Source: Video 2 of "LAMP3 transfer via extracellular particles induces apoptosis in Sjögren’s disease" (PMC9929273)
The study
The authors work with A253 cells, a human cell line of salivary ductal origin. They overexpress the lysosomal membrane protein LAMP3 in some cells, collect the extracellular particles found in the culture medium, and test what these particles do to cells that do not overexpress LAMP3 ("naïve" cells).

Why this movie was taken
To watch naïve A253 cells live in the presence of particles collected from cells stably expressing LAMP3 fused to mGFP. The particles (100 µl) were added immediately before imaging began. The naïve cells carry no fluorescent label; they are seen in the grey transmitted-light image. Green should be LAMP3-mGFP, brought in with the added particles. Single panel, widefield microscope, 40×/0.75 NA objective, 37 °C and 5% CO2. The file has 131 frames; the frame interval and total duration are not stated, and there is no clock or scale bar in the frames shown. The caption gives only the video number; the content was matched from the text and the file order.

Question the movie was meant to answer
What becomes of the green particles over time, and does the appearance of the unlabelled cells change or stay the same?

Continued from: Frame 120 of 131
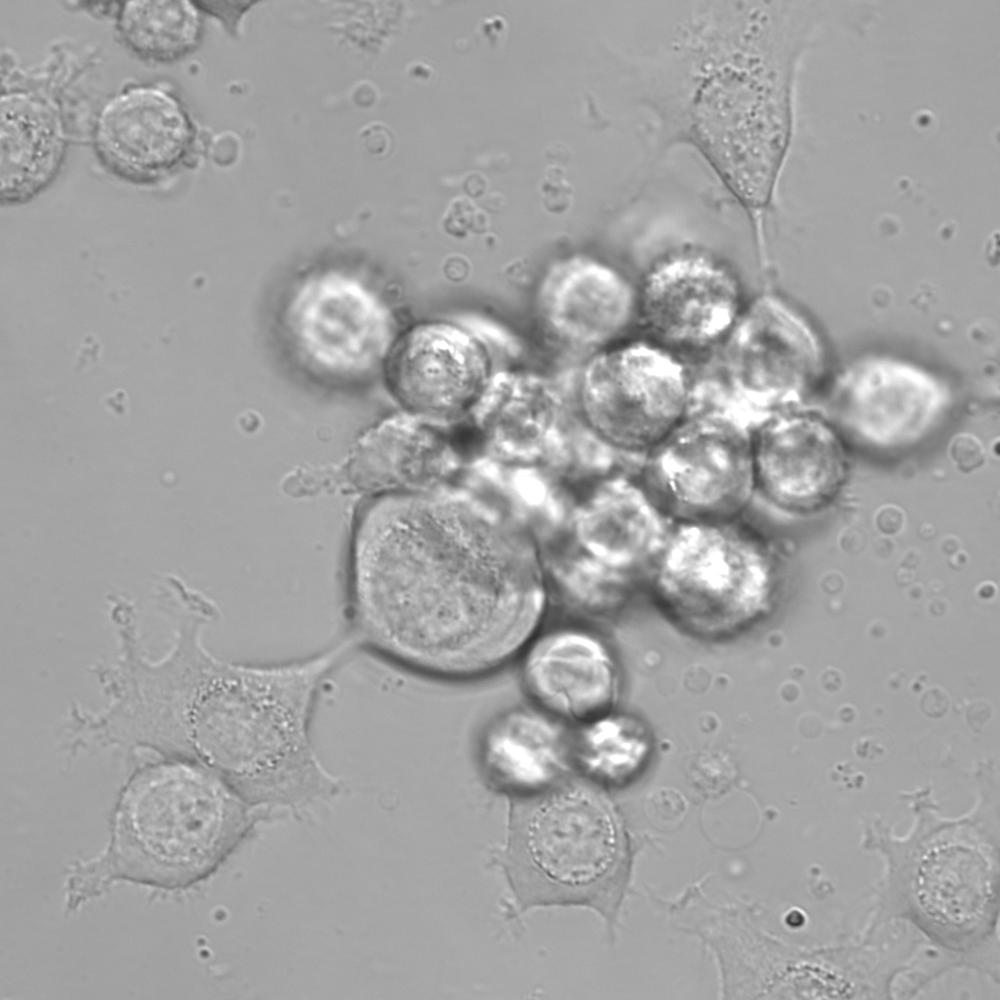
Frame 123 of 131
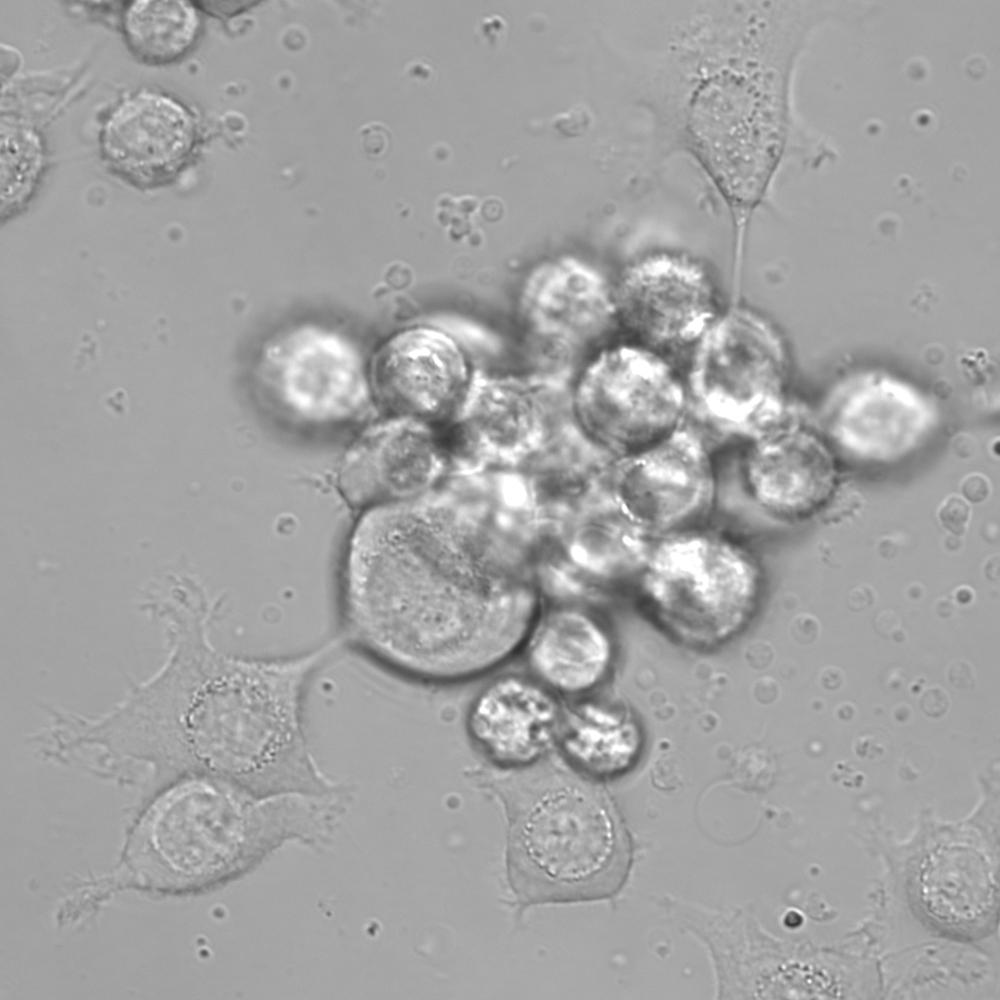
The mound's outlying cells keep testing new footholds while its core stays cohesive. The clearest advance is in the far pair: the rounder member steadily pushes a broad, ruffled lobe along its partner's lower edge and draws out into a spindle, probably by actin-driven protrusion, while the partner's own outer fringe extends. The granular cell above the lobed cell pulls in its trailing strand to a short tuft and gathers its organelles toward the mound, leaving a clear, thin-membraned end.

The small creased sphere swings briefly off the lobed cell, then settles back as its creases soften. The two bodies beyond it lift away from the separate cell below, whose lower spikes shorten into a smoother margin. They now look lumpy and similar in size; blebbing or cell damage could explain this, and division remains unproven. The granular cell's tether lengthens but holds.

LAMP3-mGFP remains undetectable, giving no evidence of uptake.

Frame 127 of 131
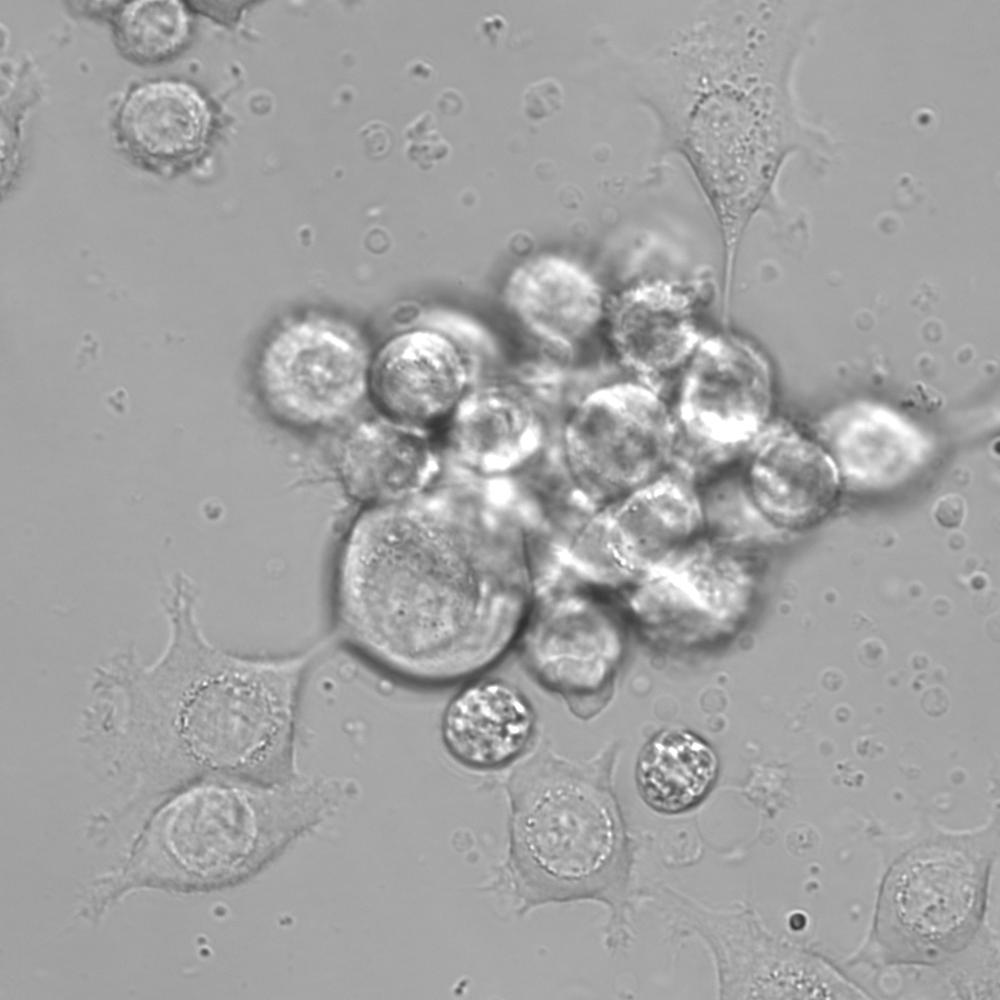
The two lumpy bodies beneath the mound have let go of each other and rounded up. One smooths first beside the lobed cell, then its partner moves abruptly to the far side of the separate cell and becomes a matching sphere. Both are packed with coarse, refractile vesicles and show no clear nucleus. This suggests vacuolated, stressed or dying cells that have lost adhesion. One such sphere was already visible while it circled the small cell, so the vesicle-filled state is older than this separation and now shows in both.

The neighbouring creased cell pushes out a smooth, organelle-poor tongue and quickly draws it back to a small cap, behaviour more like a bleb than a stable lamella. The separate cell below reverses its recent smoothing, growing pointed processes at its upper and lower corners, probably renewed actin-driven probing. In the far pair, the rounder member's broad lobe tapers while its partner gathers its outer fringe into a ruffled lamella.

The mound's core stays cohesive. No LAMP3-mGFP is detectable, including in the vesicle-filled spheres; since the label has faded even on debris outside the cells, its absence neither links those vesicles to particle uptake nor excludes it.

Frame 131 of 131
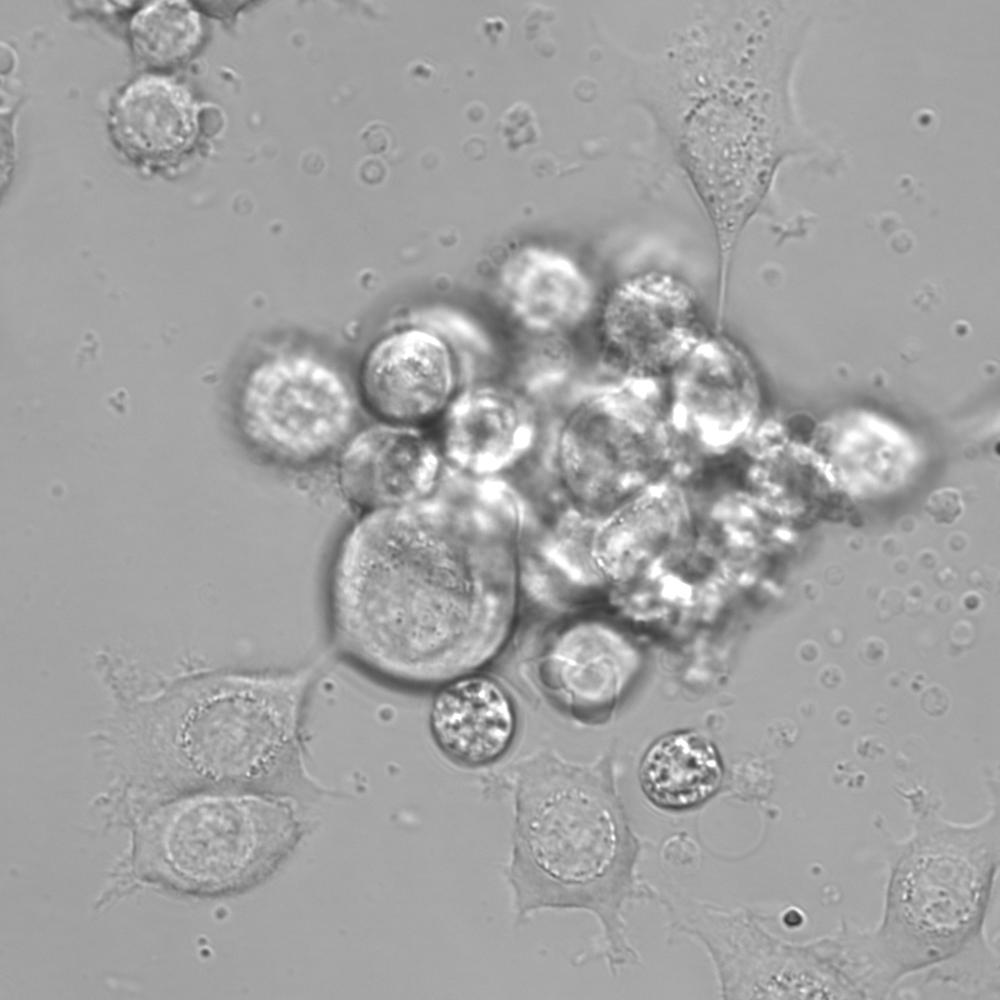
Cells on the mound's flank away from the lobed cell appear to be breaking down. The already lumpy cell at the lower edge coarsens first and sheds blurred fragments. Its neighbour beside the bright outer cell then loses its round outline, and soon both merge into a heap of blebs with no clear boundaries. This resembles apoptotic blebbing, where contraction tears membrane from the cortex, though without a death marker, other forms of lysis or violent blebbing remain possible. My statement that the mound's core stays cohesive now holds only for the rest of the pile.

Living remodelling continues. The creased cell withdraws its tongue, smooths, then puts out new thin veils. In the far pair, the rounder member retracts its tapered end into an oval while its partner loses its upper spike. The vesicle-filled spheres persist.

LAMP3-mGFP remains undetectable. The movie therefore ends with changing cell shapes and some probable death, but without demonstrated uptake or a control to link either to the particles.

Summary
A253 cells balance cell-cell adhesion and cortical tension, which hold them in compact groups, against substrate grip and actin-driven protrusion, which spread them. LAMP3-mGFP marks donor membrane on the added particles. Times are frame numbers because the interval is unknown.

At frame 1 a taut mound sits among rounded and spread cells, with three LAMP3-mGFP bodies outside. By frames 18-35 marginal cells, including the lobed cell, flatten out and the mound loosens. By frames 68-72 its cells read as separate spheres. Marginal cells then re-wrap the underside (75-86), but the seam splits by frame 95. Outlying cells repeatedly spread, retract and bleb throughout, whereas the separate cell below stays spread after about frame 79.

A large LAMP3-mGFP aggregate reaches the mound by frame 6, comes and goes beneath it, and ends on debris (86-107); another body drifts free (74-106). Both fade, and nothing is detectable from 108. A vesicle-filled sphere is visible from 99 and two by 127, and one flank of the mound breaks into blebs by 131, probably cell death.

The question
The movie answers partly. The large particles stay outside the cells: they touch the mound's border, pass over one flattened cell and are left outside as it rounds (39-43), and lie on debris or drift past. One small spot moves with the mound's cells at 17-23, so it is bound to or inside one; no other cell-associated spot lasts, and uptake is not shown. The label fades on debris that stays sharp, and LAMP3-mGFP dims by about 45% over 12 exposures in the donor-cell movie, so bleaching is likely. Most fluorescent proteins also lose signal in acidic organelles (PMC6032295). Loss of signal is therefore neither entry nor its absence.

Cell appearance clearly changes: compare frames 1, 72, 111 and 131. The mound loosens, some cells spread, and others probably die. Cells without visible particle contact also reshape, and there is no untreated control, so this movie cannot show that the particles cause these changes.

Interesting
1. Detached cells become packed with coarse, refractile vesicles, one by frame 99 and a second by 123-127, long before the flank breaks down. This could reflect swollen endolysosomes, lipid droplets or a dying state; I am confident of the appearance, not the cause. LysoTracker, a lipid dye and annexin V/propidium iodide, with and without particles, would separate these.

2. The mound changes from one smooth body to distinct spheres, with a temporary wrapping layer (1, 72, 86, 111). Cell-cell adhesion may be weakening while tension persists. The loosening is clear; the mechanism is a guess. E-cadherin and myosin reporters, myosin inhibition, and control-particle and untreated movies would test it.

3. A small LAMP3-mGFP spot keeps its place among the mound's cells as they move (17-23), unlike the large bodies, whose signal and vesicle image shift as if one drifting body were recorded twice. Small particles may be the ones that bind or enter. My confidence is high that it moves with the mound, low that it is inside; confocal sections with a membrane dye and an acid-stable, bleach-resistant tag would test it.

